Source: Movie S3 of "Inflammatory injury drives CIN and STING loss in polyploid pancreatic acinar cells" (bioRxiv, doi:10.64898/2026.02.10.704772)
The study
The authors grow organoids from acinar cells of the untransformed adult mouse pancreas (mADOs), in which the cells undergo acinar-to-ductal metaplasia. Many acinar cells have two nuclei, and the authors use live imaging to study how such cells behave in culture.

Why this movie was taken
It is one of three example movies (S3-S5) following binucleated cells, used to compare nuclear placement, cell shape and spindle geometry. The organoid is from an EGFP-Tuba mouse, untreated, at "12" (presumably day 12 of culture). EGFP-α-tubulin (cyan; shown from dark blue to white) labels microtubules, including any mitotic spindle. There is no DNA marker. Single panel, maximum intensity projection of a confocal z-stack (2 µm steps). Frames are 10 min apart; the printed clock runs from 42:40 to 47:40, read as hours:minutes, and its zero point is not stated. Scale bar 10 µm. The file is labelled S3; S4 and S5 are the same kind of recording.

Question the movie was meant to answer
How are the two nuclei placed relative to the cell's long and short axes, and what do the cell and its microtubules do over time?

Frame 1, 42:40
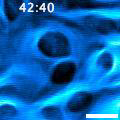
Acinar cells normally secrete digestive enzymes, and many carry two nuclei. In these organoids they undergo acinar-to-ductal metaplasia, losing secretory identity and taking on duct-like features, and they can re-enter the cell cycle. EGFP-α-tubulin reports the microtubules, which in interphase form a network that shapes the cytoplasm and helps position nuclei. Tubulin is largely kept out of an intact nucleus, so nuclei appear as dark gaps. In other animal cells, entry into mitosis replaces this network with a spindle, often aligned with the cell's long axis. A binucleated cell has two chromosome sets and probably extra centrosomes, so the movie tests whether its nuclei's placement relates to cell shape and to any spindle that forms.

The central cell appears to be in interphase: tubulin is spread through its cytoplasm, with no spindle or bright paired poles. Its probable two nuclei, about 10 and 8 µm across, lie close together, separated by a thin tubulin-rich layer, and a stronger microtubule rim surrounds the upper one. The lower gap is darker, so it could be at another depth or even be a vacuole. Without a membrane marker, the cell's borders and long axis are uncertain, though elongated neighbours with dense microtubule bundles flank it.

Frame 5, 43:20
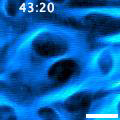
The central cell stays in interphase for these 40 minutes but reorganises microtubules around its probable nuclei. EGFP-α-tubulin, at first a weak rim around the upper nucleus, gathers by 43:00 into a broad arc along the side facing away from its partner, then extends along the cell's flank. Bundling of existing microtubules there, or a shift of the network, would explain this better than spindle assembly, since no paired poles appear.

The upper nucleus becomes more oval while the pair stays close, about 9 µm between centres, with the tubulin-rich layer still between them. Microtubule or neighbour-cell pressure may be deforming it, although rotation could look similar. The lower gap's outline fluctuates rather than growing steadily: it is larger at 43:00, smaller again at 43:10 and larger at 43:20. That suits a soft body being jostled or tilted more than a swelling one; its persistence fits a second nucleus but does not exclude a vacuole. The upper nucleus's edge also blurs at 43:20, which overlapping cytoplasm in the projection could cause, so it is not yet evidence of envelope breakdown.

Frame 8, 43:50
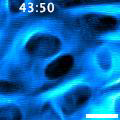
The central cell remains in interphase, and its probable nuclei are being reshaped rather than dismantled. The upper nucleus is briefly angular at 43:30, then becomes a smooth oval with a sharp edge by 43:50. Its earlier blur therefore was not envelope breakdown.

The lower body narrows to roughly 10 by 6 µm, its long side parallel to the thin tubulin layer and the neighbour's thick microtubule bundle. Squeezing between the partner nucleus and that flank could cause this, though rotation or a shift in depth could too. The pair stays together and moves slightly, partly with the neighbours.

EGFP-α-tubulin still caps the outer side of the upper nucleus, concentrated at one shoulder, without paired poles. Haze over that nucleus increases, most likely from cytoplasm above or below it in the projection, given its crisp border. The lower body stays almost black, so it excludes tubulin through nearly the whole projected depth: a nucleus filling that depth or a vacuole would fit.

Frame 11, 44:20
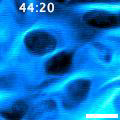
The central cell is still in interphase. Its upper nucleus relaxes from a flattened oval to a rounder shape, about 10 by 8 µm, mostly by 44:10, and keeps a sharp edge. Its interior becomes more evenly dark as the haze clears, which supports the earlier reading of overlapping cytoplasm rather than tubulin entering through a broken envelope. EGFP-α-tubulin tightens from a broad cap into a narrower rim along the outer shoulder and continues down the flank. Microtubules probably conform to the nucleus here, since no paired poles form.

The lower body stays smooth until 44:00, then turns angular by 44:10. Meanwhile the neighbour below shifts toward it by almost 3 µm, and that cell's thick microtubule bundle bends around its own nucleus, narrowing the gap. Pressure from this neighbour is a plausible cause, though a depth change could alter the outline too. The pair drifts about 1.5 µm the same way as the neighbour without separating, so tissue movement probably carries it. The lower body's nuclear identity remains unproven.

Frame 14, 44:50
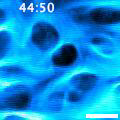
The central cell remains in interphase, and its two probable nuclei move as a unit. Both shift about 2.5-3 µm in the same direction, fastest in the last 10 minutes, while their centres stay about 9 µm apart. The neighbour's nucleus below moves a similar distance the same way, so tissue movement probably carries the pair, rather than the cell's own microtubules repositioning it.

EGFP-α-tubulin loses its sharp rim at the upper nucleus's outer shoulder, while the layer between the bodies becomes a compact, brighter band. Microtubules may be bundled or compressed there. Cytoplasmic signal also rises in neighbouring cells, so this need not mean new polymer. No paired poles appear.

The upper nucleus rounds to about 8-9 µm; its haze clears by 44:40 and returns by 44:50, fitting shifting cytoplasmic overlap. The lower body changes from angular to a smooth bean, indented along the shared band. That suggests it is deformable and pressed by the band or its partner, but a nucleus or vacuole could do this.

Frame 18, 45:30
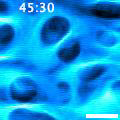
The central cell is still in interphase, and its two probable nuclei draw together against a sharper microtubule layer. Their centres first separate slightly, to 9.5-10 µm at 45:00-45:10, then close to 8-8.5 µm by 45:30 as their axis tilts. Neighbouring nuclei drift mostly the same way, so tissue movement explains part of the travel but not this relative approach.

As they close, EGFP-α-tubulin between them sharpens into a thin, straight line about 6 µm long, and the upper nucleus becomes an oval, roughly 10 by 7 µm, with its flatter side along the line. Microtubules are probably aligned or squeezed there. A border between two cells could look alike, and a lone line without paired poles is not a spindle.

The lower body rounds up, then tubulin haze covers its inner side, leaving a dark crescent. A neighbour's nucleus gains similar haze at 45:30, so overlapping cytoplasm is likely. Losing its near-blackness makes the lower body resemble its partner more, without excluding a vacuole.

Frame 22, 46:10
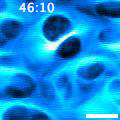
The central cell now builds up microtubules between its two probable nuclei and may be leaving interphase. The EGFP-α-tubulin line is thin and weak at 45:40, then brightens and thickens in every frame from 45:50. By 46:10 it spans about 11 µm, extends past the nuclei at both ends, and widens at one end into a bright patch with a surrounding glow. Neighbours do not brighten comparably and the cell's outer cytoplasm dims, so tubulin is probably being redistributed into this site. Squeezing alone, suggested earlier, no longer explains the change.

Centrosomes gathered there and nucleating more microtubules, as other animal cells do in prophase, would fit; dense interphase bundling remains possible without a centrosome or DNA marker. Both bodies keep crisp, dark interiors, arguing against envelope breakdown, and no bipolar spindle has formed. They stay about 7.5 µm apart. Their matching borders around the shared array make a second nucleus likelier than a vacuole, and a cell-cell border a weaker explanation for the line.

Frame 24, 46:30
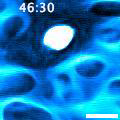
The central cell enters mitosis, and both probable nuclei give way to a single shared spindle. At 46:20 tubulin floods the upper nucleus, with a bright fleck inside and its edge nearly lost, while the lower body is only partly filled. Nuclear envelopes are therefore probably breaking down, the upper one slightly ahead, although depth could exaggerate the lag. The array between them is concentrated toward its two ends, about 6 µm apart, probably marking centrosomes. One end is broad and forked, so it could hold more than one, and a brief extra pole is not excluded.

By 46:30 both gaps are gone. EGFP-α-tubulin forms one compact spindle, roughly 9.5 by 7 µm, where the nuclei met. The surrounding cytoplasm loses more than half its signal while neighbours hold steady. In flat HeLa cells, interphase microtubules are likewise lost at envelope permeabilisation, freeing tubulin for the spindle (PMC5778756). The darkened cell is roughly 30 by 15 µm. The likely poles follow the earlier band, placing the spindle within about 10° of its long axis and nearly perpendicular to the line that joined the nuclei. Saturated signal hides any extra poles and chromosome alignment.

The lower body's loss alongside its partner strongly favours a nucleus over a vacuole, and the earlier band now reads as prophase.

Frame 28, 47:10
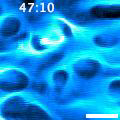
The central cell completes chromosome segregation on a bipolar spindle. From 46:30 to 46:50 the spindle stays compact and saturated, consistent with chromosomes attaching and aligning, though plate formation is hidden. At 47:00 it lengthens modestly along its axis and gains a halo, probably anaphase beginning. By 47:10 EGFP-α-tubulin outlines just two dark crescents about 10 µm apart, most likely separated chromosome masses excluding tubulin. Bright bundles between them fit a central spindle; caps on their outer sides fit polar microtubules. The cytoplasm brightens as tubulin leaves the shrinking spindle and an interphase-like network regrows, suggesting late anaphase or telophase.

Two crescents support the earlier pole assignment: the division axis follows the prophase band, perpendicular to the former internuclear line and roughly along the cell's long axis. Both nuclei's chromosomes probably shared this spindle, which would give each side one combined set, but without a DNA marker small lagging chromosomes could be missed. No clear cleavage furrow is visible yet.

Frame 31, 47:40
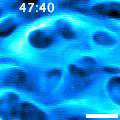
The dividing cell leaves mitosis and rebuilds two interphase nuclei, with no visible third body. The bright central spindle is gone by 47:20, and EGFP-α-tubulin concentrates on the outer side of each nucleus. This fits microtubules growing back from the former poles, where centrosomes probably lie. One mass is lost by 47:30, when an arc already runs over both nuclei; the other persists until then and disperses by 47:40, leaving the arc. The thin crescents swell into tubulin-free bodies, one about 7 by 5 µm and the other smaller and lobed. Reassembled envelopes and decondensing chromatin would explain this, though overlap may create the lobing.

Their centres approach from about 10 to 8 µm. No midbody-like bridge or clear furrow shows, so cytokinesis is unproven. Daughters could be pressed side by side with the bridge hidden, or cytokinesis failed and the cell is binucleated again. If the shared spindle pooled two diploid nuclei, each new nucleus would be tetraploid either way.

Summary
A binucleated cell can build one spindle between its two nuclei and so probably pool their chromosomes. From 42:40 to 45:30 the central cell stays in interphase. Its two probable nuclei deform and drift with the tissue, about 8-10 µm apart, and EGFP-α-tubulin concentrates around the upper nucleus and then between the pair. From 45:50 to 46:10 that layer thickens into a bright band, probably prophase centrosomes nucleating microtubules. Tubulin enters the upper nucleus at 46:20 and both gaps vanish by 46:30, which fits envelope breakdown. One compact spindle replaces them as the cytoplasm loses over half its signal. It lengthens at 47:00, probably at anaphase onset. Two tubulin-excluding crescents with central bundles between them mark segregated chromosomes at 47:10. By 47:40 the cytoplasmic network is back and two nuclei have re-formed. If both original nuclei were diploid, each new one would be tetraploid; completion of cytokinesis is not visible.

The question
The movie answers most of it for this cell. The nuclei lie side by side across the cell's short axis. The best view of cell shape is the darkened mitotic cell at 46:30, roughly 30 by 15 µm: its long axis lies about 70-80° from the line that joined the nuclei and within about 10° of the spindle. Without a membrane marker this outline is an estimate, but the authors' caption also describes nuclei on the short axis and division along the long axis. A band forms between the nuclei (45:50-46:10), becomes a single spindle (46:30), and segregates two masses along the band's direction (47:10). Saturation hides pole number and chromosome alignment, and whether two daughters or one binucleated cell result is not visible by 47:40. One cell cannot establish a rule.

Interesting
1. The internuclear band matches the later division axis before envelope breakdown, but a band alone does not ensure two poles. In Movie S5, with nuclei along the long axis, a similar line formed between the nuclei just before a four-pointed spindle. Side-by-side nuclei across a long cell may let centrosomes cluster into two poles; I am confident of the alignment, less of the mechanism. Test: image centrin and H2B reporters, then reshape the cell or displace a nucleus.

2. Mitosis takes about 40-50 minutes from probable envelope breakdown to chromosome separation, with near-synchronous nuclear loss. The cells in Movies S4 and S5, which formed multipolar spindles, took about as long, so a bipolar start gave no obvious time advantage. Shared cytoplasmic Cdk1 activity could coordinate the nuclei. Confidence is moderate at 10-minute sampling. Test: one-minute imaging with NLS and kinetochore reporters, compared with mononucleated cells.

3. The new nuclei approach from about 10 to 8 µm beneath a continuous-looking microtubule arc, with no midbody. In Movie S4 the nuclei stayed far apart and a narrow, bright midbody-like bar was obvious within 30 minutes of segregation and lasted about an hour. Its absence here over the same interval makes failed cytokinesis worth testing, although daughters pressed together with a hidden bridge remain possible, and the authors call this a division. Confidence is low. Test: add membrane and Anillin reporters, follow longer, and measure DNA content in each nucleus.

